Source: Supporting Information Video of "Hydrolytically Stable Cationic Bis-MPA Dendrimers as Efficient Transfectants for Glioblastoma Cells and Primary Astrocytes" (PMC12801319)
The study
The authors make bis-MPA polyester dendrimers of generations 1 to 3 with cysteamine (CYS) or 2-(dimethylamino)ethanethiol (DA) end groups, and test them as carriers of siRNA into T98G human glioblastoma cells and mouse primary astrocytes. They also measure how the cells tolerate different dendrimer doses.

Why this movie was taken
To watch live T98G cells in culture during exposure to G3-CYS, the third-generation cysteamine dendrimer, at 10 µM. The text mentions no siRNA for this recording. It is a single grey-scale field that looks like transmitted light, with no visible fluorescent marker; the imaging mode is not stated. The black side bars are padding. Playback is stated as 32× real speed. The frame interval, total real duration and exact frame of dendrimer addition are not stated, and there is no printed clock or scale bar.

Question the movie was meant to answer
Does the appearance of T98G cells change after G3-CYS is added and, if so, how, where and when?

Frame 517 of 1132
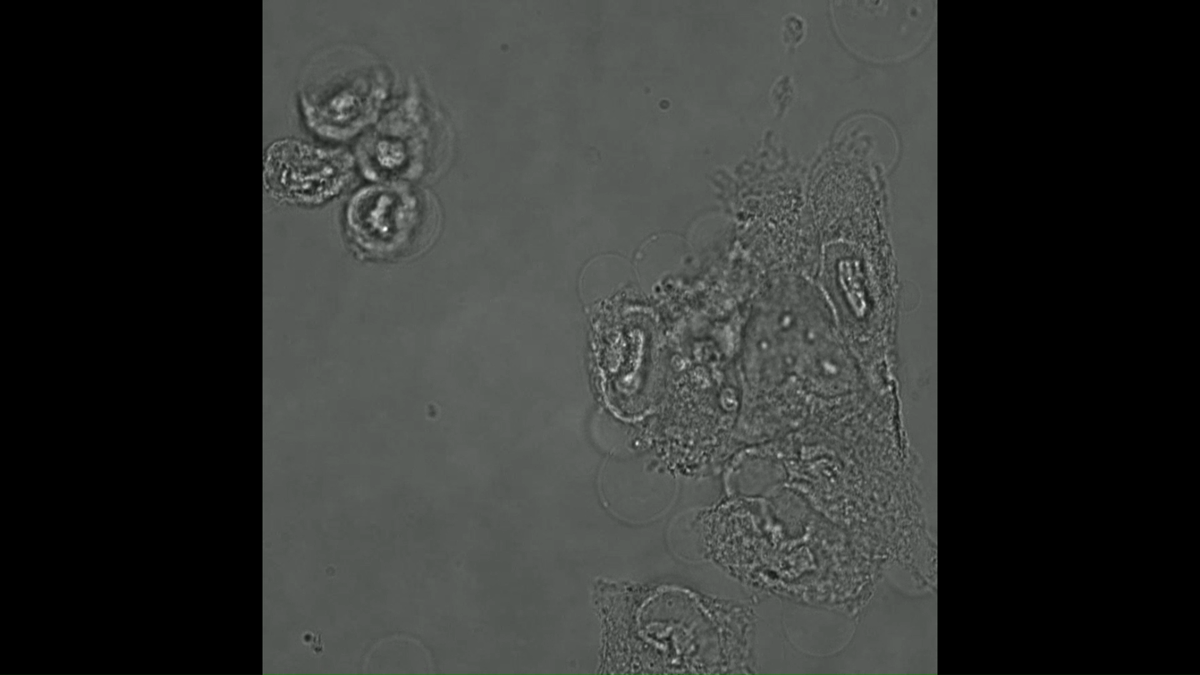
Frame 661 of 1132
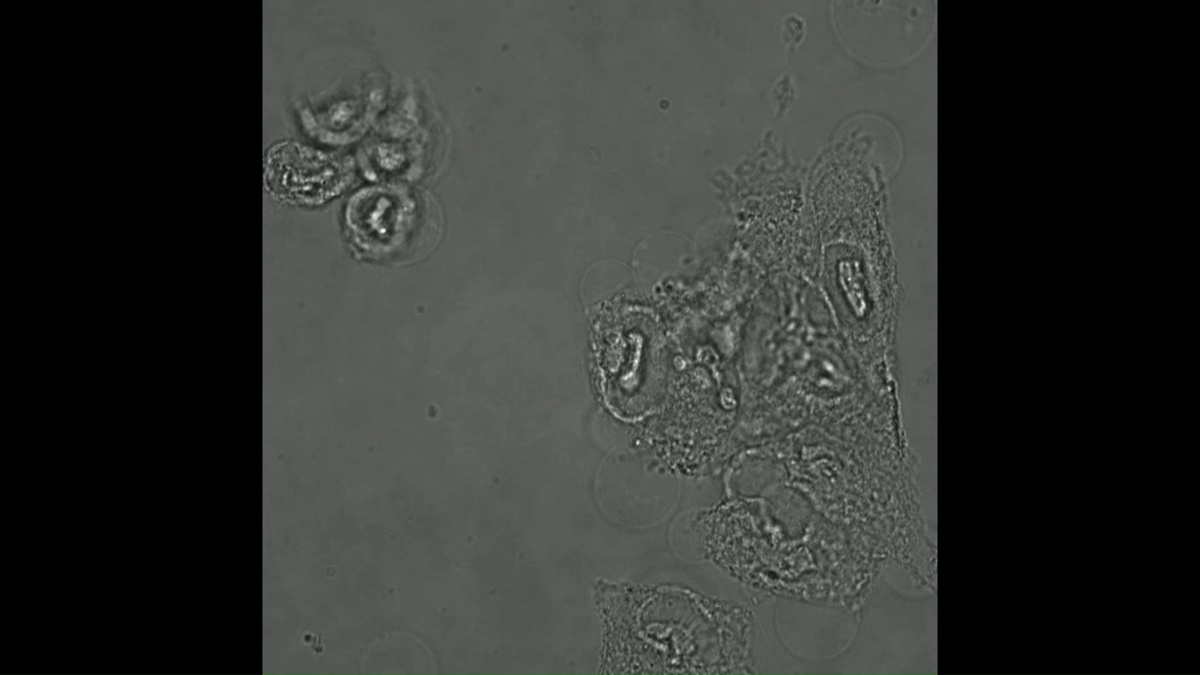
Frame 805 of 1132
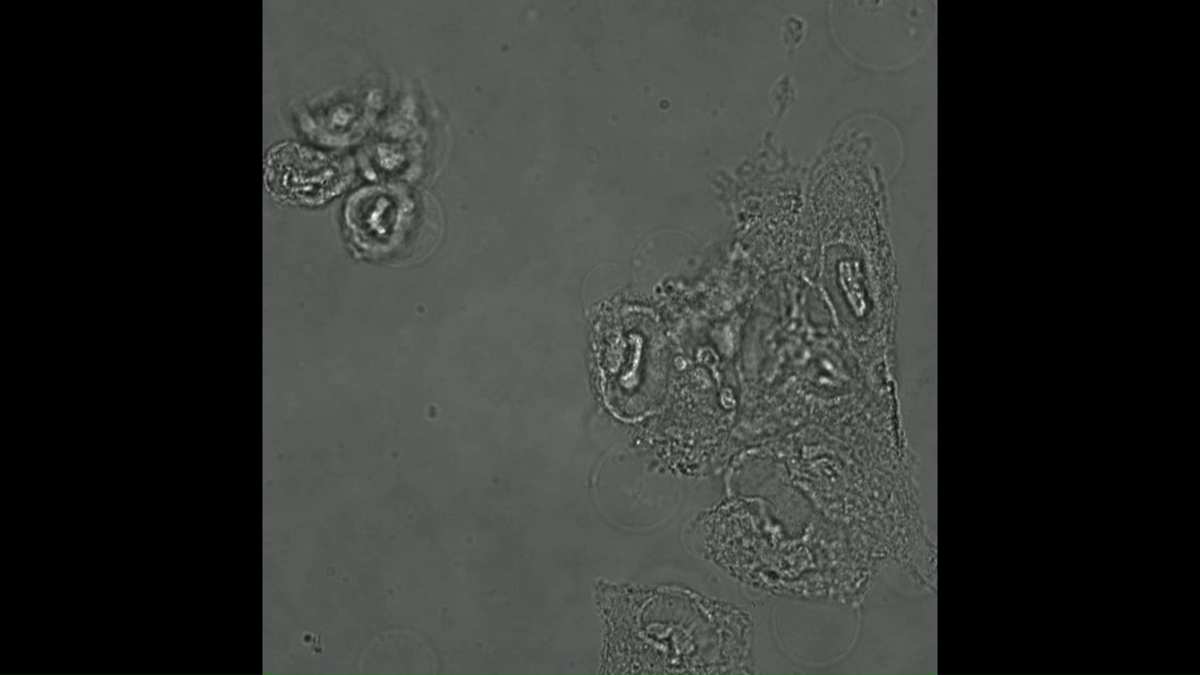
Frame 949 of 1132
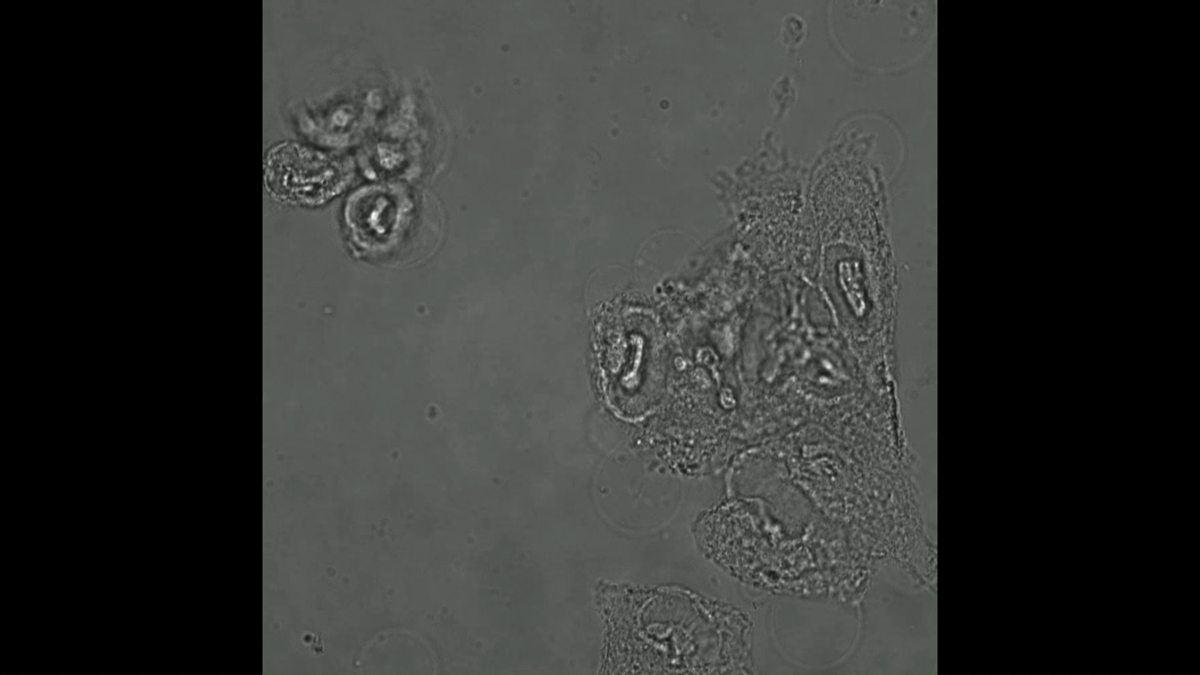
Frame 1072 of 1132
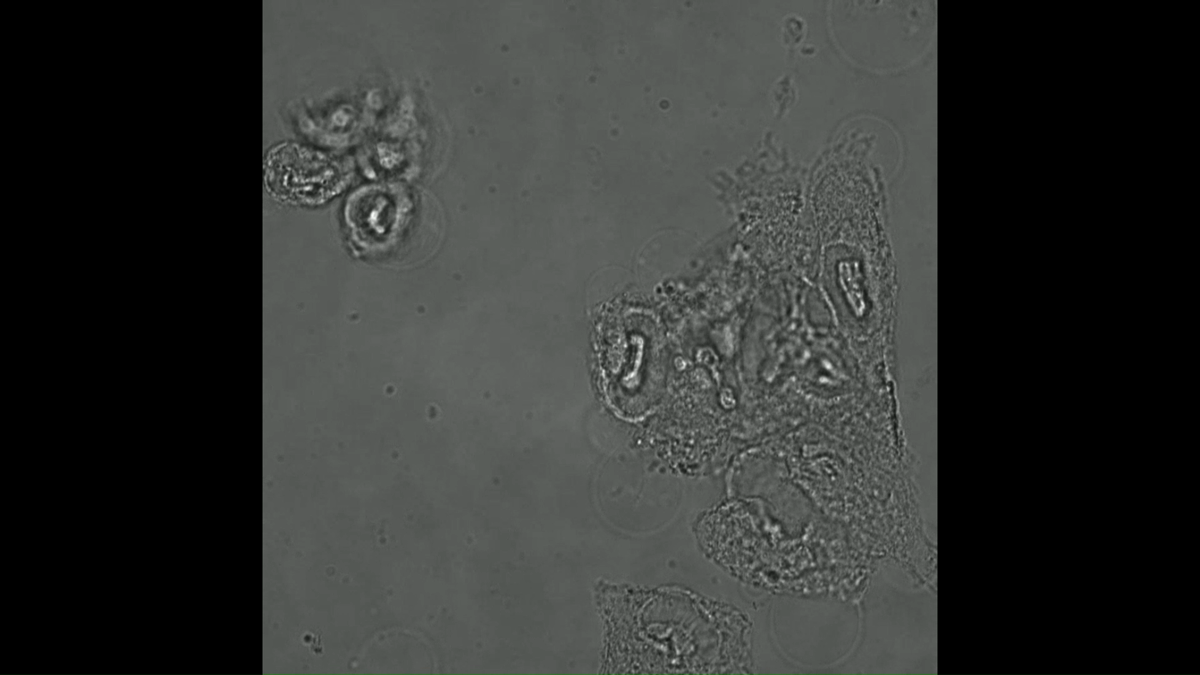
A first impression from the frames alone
Chromatin condenses into angular, solid-looking bodies inside a larger outline, apparently built around nucleolus positions. Seen: in the elongated cell the contents become a straight-sided block inside a wider outline. In the compact cell they become a crescent or L whose lower end lies where a bright nucleolus-like spot sat through frame 421. Both shapes then hold to the end without rounding. Inference: the condensate behaves as a gel or solid that detached from the envelope and may be anchored at nucleoli. Direct complexing of DNA by G3-CYS is one speculative cause, cation-driven compaction another.

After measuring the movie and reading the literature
Dying nuclei shrink inward, carrying bright spots along
In one movie of glioblastoma cells exposed to a toxic, positively charged dendrimer, the contents of four measured nuclei shrink inward one after another, and in the three with several trackable bright spots (probably nucleoli) the spots are drawn closer together rather than acting as fixed anchors.

The limits come first. This is one unlabelled field with no control, so the movie cannot show that the material is chromatin, that the spots are nucleoli, that the body is solid, or that the dendrimer is inside the nucleus.

What is seen is clear. In the elongated cell an inner edge leaves the nuclear border near frames 300-340, moves inward about 20 pixels and stops by about 480; the resulting straight-sided body persists to the end. In the compact cell a bar or L forms from about 410-420 and takes in the former bright spot, although its pattern still shifts later. An edge also retracts in the bottom nucleus near 280-300, and the central nucleus changes near 520. So four nuclei were measured, an edge was traced in three, and one compact angular body resulted in only two. Others look similar but were not measured. Drift of at most about two pixels and a steady background argue against artefact.

The anchoring idea fares less well. If spots were fixed anchors they should stay still. In the three nuclei with several spots, nine of nine safely tracked pairs draw together, seven of them by 20-33% and two by only 10-12%. Two pairs using spot A were set aside because its tracker ended between beads. The spots therefore travel with shrinking material, as inclusions in a connected network would. Contraction is not uniform, distances are projections, and little baseline was tracked. A persisting, fixed outline is secure in the compact and bottom nuclei; in the elongated cell the outer line moves too and may partly be a cell-cell border.

The most likely biology is ordinary necrotic nuclear condensation after membrane damage, since large blebs precede three of the collapses. The trigger is open. Divalent ions compact chromatin in permeabilised HeLa cells, but with foci along membrane and nucleolus. The dendrimer might act directly, yet at a tenfold lower dose it lies with mitochondria.

The paper uses the video only for fast toxicity and speaks of blebs and membrane disruption; the passages, Figs 4 and 5 and the supplement text mention no nuclear change. Ten searches found related condensation but no direct match. What remains new is a label-free, time-resolved view of nuclear contraction with converging spots. I rate it a new case of a known kind. Imaging H2B, lamin, fibrillarin and labelled dendrimer, against digitonin with and without divalent ions, would decide.

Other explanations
1. Direct complexing by G3-CYS (about 30%). For: polycation that binds siRNA, 10 uM. Against: unlabelled here; at 1 uM for 6 h the labelled dendrimer lies with mitochondria and not visibly in the nucleus, though at lower dose. Deciding test (labelled dendrimer at 10 uM) cannot be run.
2. Calcium or magnesium, or energy loss (about 50%). For: PMC3694102 in permeabilised HeLa cells. Against: at 8 mM Mg the foci there lie mainly along nuclear membrane and nucleolus, unlike the retraction here. Deciding test (digitonin with and without ions) cannot be run.
3. Space between the nuclear membranes swells and the inner membrane stays on the chromatin (about 20% as reason for the clear rim, not exclusive). For: smooth rims. Against: spots inside also converge. Needs lamin.
4. The outer line in the elongated cell is partly a cell-cell border (about 35%): it moves inward until about frame 500 and splits. A fixed outline was found in 2 of 3 edge-traced nuclei (compact, bottom).
5. Rotation or vertical collapse instead of true contraction (about 15%). For: single focal plane. Against: pairs in different directions shrink.
6. Focus, drift or compression artefact (under 3%).
7. Apoptosis (under 5%): no fragmentation into separate bodies, with swelling and blebbing.

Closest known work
Nearest opened: PMC3694102 (passages). Same: Ca2+ or Mg2+ strongly compact chromatin in digitonin-permeabilised HeLa nuclei. Differs: foci along nuclear membrane and nucleolus, no retraction of contents or converging nucleoli in the passages read. What is left as new: time-resolved, label-free retraction and spot convergence in whole dying cells under a cationic dendrimer.
PMC7898662 (opened, passages): 1,6-hexanediol immobilises and hyper-condenses chromatin in living cells. Same: rapid condensation and lost mobility. Differs: agent and scale; no detachment in the passages read.
PMC8050087 (opened, passages): G4-PAMAM in cytoplasm and nucleus of leukaemia cells at 48 h. Same: cationic dendrimer reaching nuclei. Differs: no time-lapse collapse.
Not opened, abstracts only: PMC6271276 and PMC10688094 (PAMAM condenses DNA in vitro); PMC4800398 (PHMB condenses bacterial chromosomes); PMC10329692 (blebbing and nuclear condensation in neuronal cells).
Ten searches of titles and abstracts gave no direct match; that is weak evidence of absence.

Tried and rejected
Fixed-anchor idea: tested by tracking, not supported. Focus, drift and splice: rejected as cause. ROI contrast as onset clock: rejected, dominated by granules and blebs; 'peak change' frames include disturbances such as a jump near frame 313 in the top-left cells. Spot A pairs (A-C -23%, A-B -20%): set aside because the tracker ends between beads. Compact edge trace before about frame 410: flat, no ridge, not used. Uniform contraction: not supported, pair shrinkage ranges from 10 to 33%. One solid block per nucleus: not general, 2 of 4. A check failed on memory; a check returned nothing and was rerun as a check. Not run: the tracker on fixed debris, and a repeat outline by a second rule. Real times are not given because the frame interval is unstated.

